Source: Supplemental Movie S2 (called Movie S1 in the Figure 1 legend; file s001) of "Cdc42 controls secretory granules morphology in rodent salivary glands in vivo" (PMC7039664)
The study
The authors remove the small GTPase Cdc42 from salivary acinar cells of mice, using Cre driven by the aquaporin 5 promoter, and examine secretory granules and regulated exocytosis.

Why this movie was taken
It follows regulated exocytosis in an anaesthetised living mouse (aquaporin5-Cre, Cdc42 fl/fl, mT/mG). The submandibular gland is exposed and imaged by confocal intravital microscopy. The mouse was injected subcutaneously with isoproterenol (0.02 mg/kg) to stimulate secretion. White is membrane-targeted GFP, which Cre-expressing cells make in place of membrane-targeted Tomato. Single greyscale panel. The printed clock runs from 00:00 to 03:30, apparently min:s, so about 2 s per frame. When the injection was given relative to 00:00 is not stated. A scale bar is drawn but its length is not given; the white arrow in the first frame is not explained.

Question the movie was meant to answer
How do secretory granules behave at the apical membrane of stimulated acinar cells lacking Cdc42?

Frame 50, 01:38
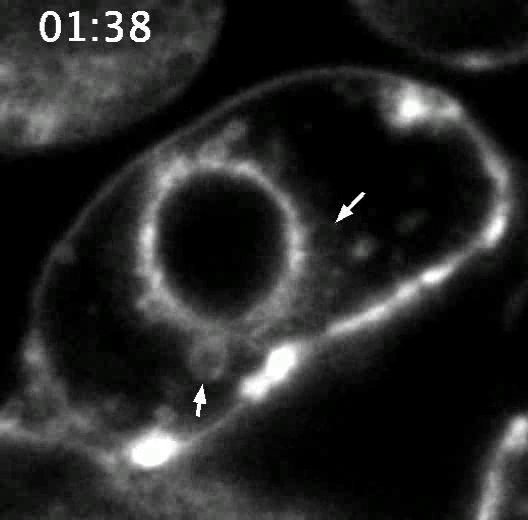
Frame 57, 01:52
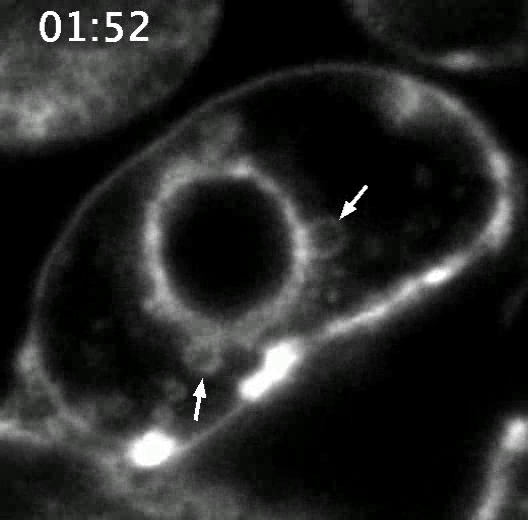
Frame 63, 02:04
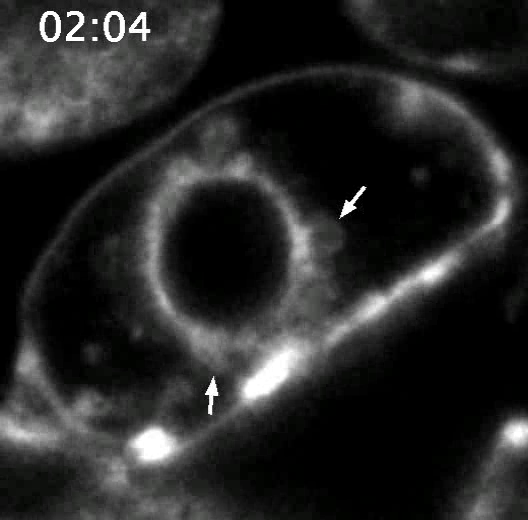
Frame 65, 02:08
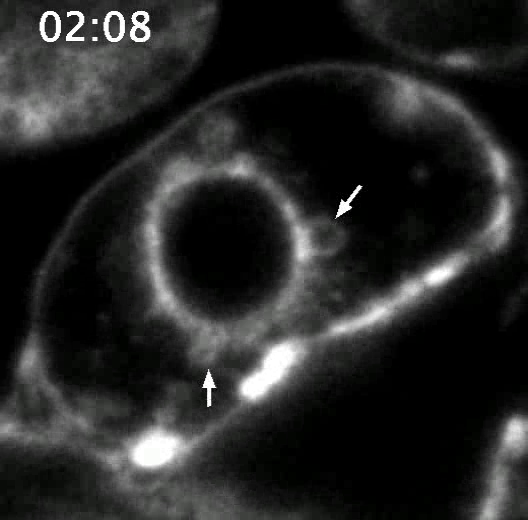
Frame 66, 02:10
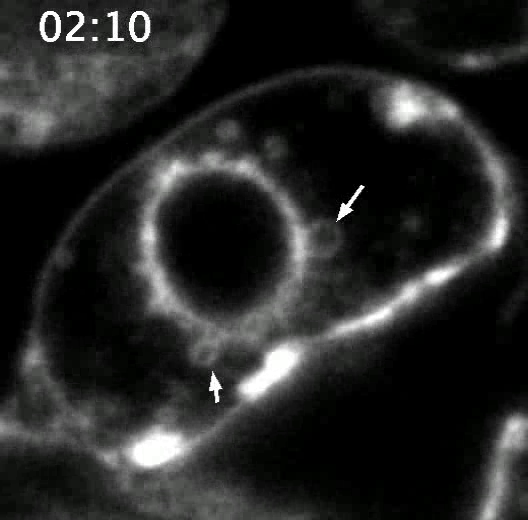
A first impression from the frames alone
A hollow compartment with a recurrent strand to the lumen does not shrink while marked compartments do. Seen: a dim ring persists through repeated section changes from about 01:34 to 03:30 at similar size, with a strand to the knob on the smaller canaliculus at several times. During this interval the second and third marked compartments shrink. Inference: one cell may contain both rapidly closing and stalled compartments. If fused, this ring may lack an actomyosin coat, have a narrow neck, or be second in a series behind the knob. It carries no author arrow. Luminal glow could imitate the strand, and the ring may not be one object throughout.

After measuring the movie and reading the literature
A membrane ring appears and does not shrink
In one stimulated mouse salivary cell lacking Cdc42, one hollow membrane-labelled vesicle appears near a small bright membrane patch and keeps its size for about two minutes while two marked granules shrink, but its apparent strand to the patch is no brighter than two blurred neighbours overlapping would give, so nothing shows that it had fused.

The decisive tests cannot be run: there is no luminal dye, actin or myosin channel, z-stack or live Cdc42-positive control, and the one test of connection that could be run went mostly against it. What follows concerns one ring in one cell.

Granules in salivary acinar cells fuse with the apical membrane, take up membrane label and collapse. The first reader saw an unmarked ring near the smaller bright patch that did not collapse, with a strand to that patch.

The ring and its constant size are real. It can be followed from about 01:16 to the end, and its radius stays at 13.3 px with a slope indistinguishable from zero. Both marked compartments that I measured shrink: the third loses about two thirds of its protrusion in 48 s. The ring also appears anew rather than merely coming into focus: at matched section its contrast goes from about -6 to 14 to 30, while four other sites do not rise. The step at 01:50 is, however, partly a plane change, because other structures change at the same frame.

The strand fails. A ridge does join ring and knob in some averaged frames, and a gap opens in others. But adding the ring's own blur to the knob's blur from ring-free frames predicts most of that brightness: 59 predicted and 59 measured in frames 59-64. Only 14 of 45 frames exceed the prediction by more than 10 levels, and only 4 of 45 if the brightest knob is used. A thin neck, or fusion outside the plane, is not excluded.

The likeliest reading (about 58%) is therefore an unfused labelled vesicle. The paper reports membrane GFP in internal vesicles and vacuoles of these cells, and at least one other ring and the knob also persist in this cell. A slow or stalled fused granule remains possible (about 28%), favoured by its in-place appearance. A section effect or successive vesicles take the rest. Actomyosin coat, narrow neck, second-in-series fusion and any role of Cdc42 are untested.

Figure 1b follows only the third compartment, gone by 80 s, and the ring is not mentioned. A later paper on this knockout already speaks of delayed granule integration, and stalled vesicles are known in fly glands. The 2019 paper with the original kinetics could not be opened. What remains is a modest, sound observation: one ring that keeps its size beside two compartments that do not.

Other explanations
1. Fused but slow or stalled granule, directly or through the knob: about 28%. FOR: in-place appearance near 01:16; a bridge in frames 97-99 above the mean-knob prediction; delayed granule integration is attributed to this model; stalled narrow-pored vesicles are known when actin or myosin is impaired. AGAINST: the strand is mostly explained by overlap; the gap in frames 93-96; follow-up is cut off at 03:30, so at least 134 s from first dim appearance is not far beyond the paper's own event, gone by 80 s. Luminal dye would decide; it was not recorded.
2. Section or drift effect, or successive vesicles at one spot: about 14%. FOR: the plane wanders, and the frame 56 step coincides with changes elsewhere. AGAINST: contrast differs between epochs at matched proxy; ring mean stays up (37 before; 57, 46, 53, 51 after) while the left cluster goes back to 42; centre and radius are stable.
3. Overlap or luminal glow making the strand, whichever vesicle type the ring is: likely, about 75%. FOR: a check. AGAINST: the ridge exceeds both flanks in averaged frames 59-64 and 103-106, though overlap of two round vesicles also gives an axial ridge.

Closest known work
Nearest opened: PMC13661217, same knockout; states that stimulus-induced fusion still occurs with delayed integration into the apical membrane, citing the 2019 and 2020 papers, and reports mGFP clusters within 1 um of the lumen. What is left as new is only a live record of one non-shrinking ring beside two shrinking compartments.
PMC7039664 (source, opened): same cell; one granule collapses by 80 s and mGFP vesicles are reported.
PMC6589572 (Shitara 2019): tried, not in the open collection, so its kinetics are unread and may already contain such cases.
PMC12478388 (opened): related preprint, vesicles accumulate below the lumen.
PMC10501449 (opened): Drosophila gland vesicles stall with narrow pores after Arp2/3 inhibition and stall with myosin II loss; cites pores persisting for minutes in pancreatic acinar cells.
PMC4686765 (opened): collapse fails and compound fusion occurs without F-actin.
PMC3388092 (opened): only its reference to Thorn and Parker 2005 on lingering ghost granules was relevant; that paper was not read.

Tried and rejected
The strand as evidence of a connection: my earlier flank comparison favoured it, but it did not model the blur of the two vesicles; the overlap test removes most of it. A tether test by correlated steps was null for both ring-knob and the control pair, so it does not discriminate. A first automatic ring fit failed on the marked compartments because the bright rim and arrows dominated; kymographs and fixed-level edges replaced it and do recover their collapse. A fixed-aperture contrast was contaminated by arrows and replaced by an arrow-masked disc with control sites. A relative-threshold edge for the second compartment was unusable. Strand following the section proxy: not supported (rho -0.11, p 0.48). Lateral drift is mostly about 1 px and at most 2.3 px. Ten literature searches found no earlier report of this ring.

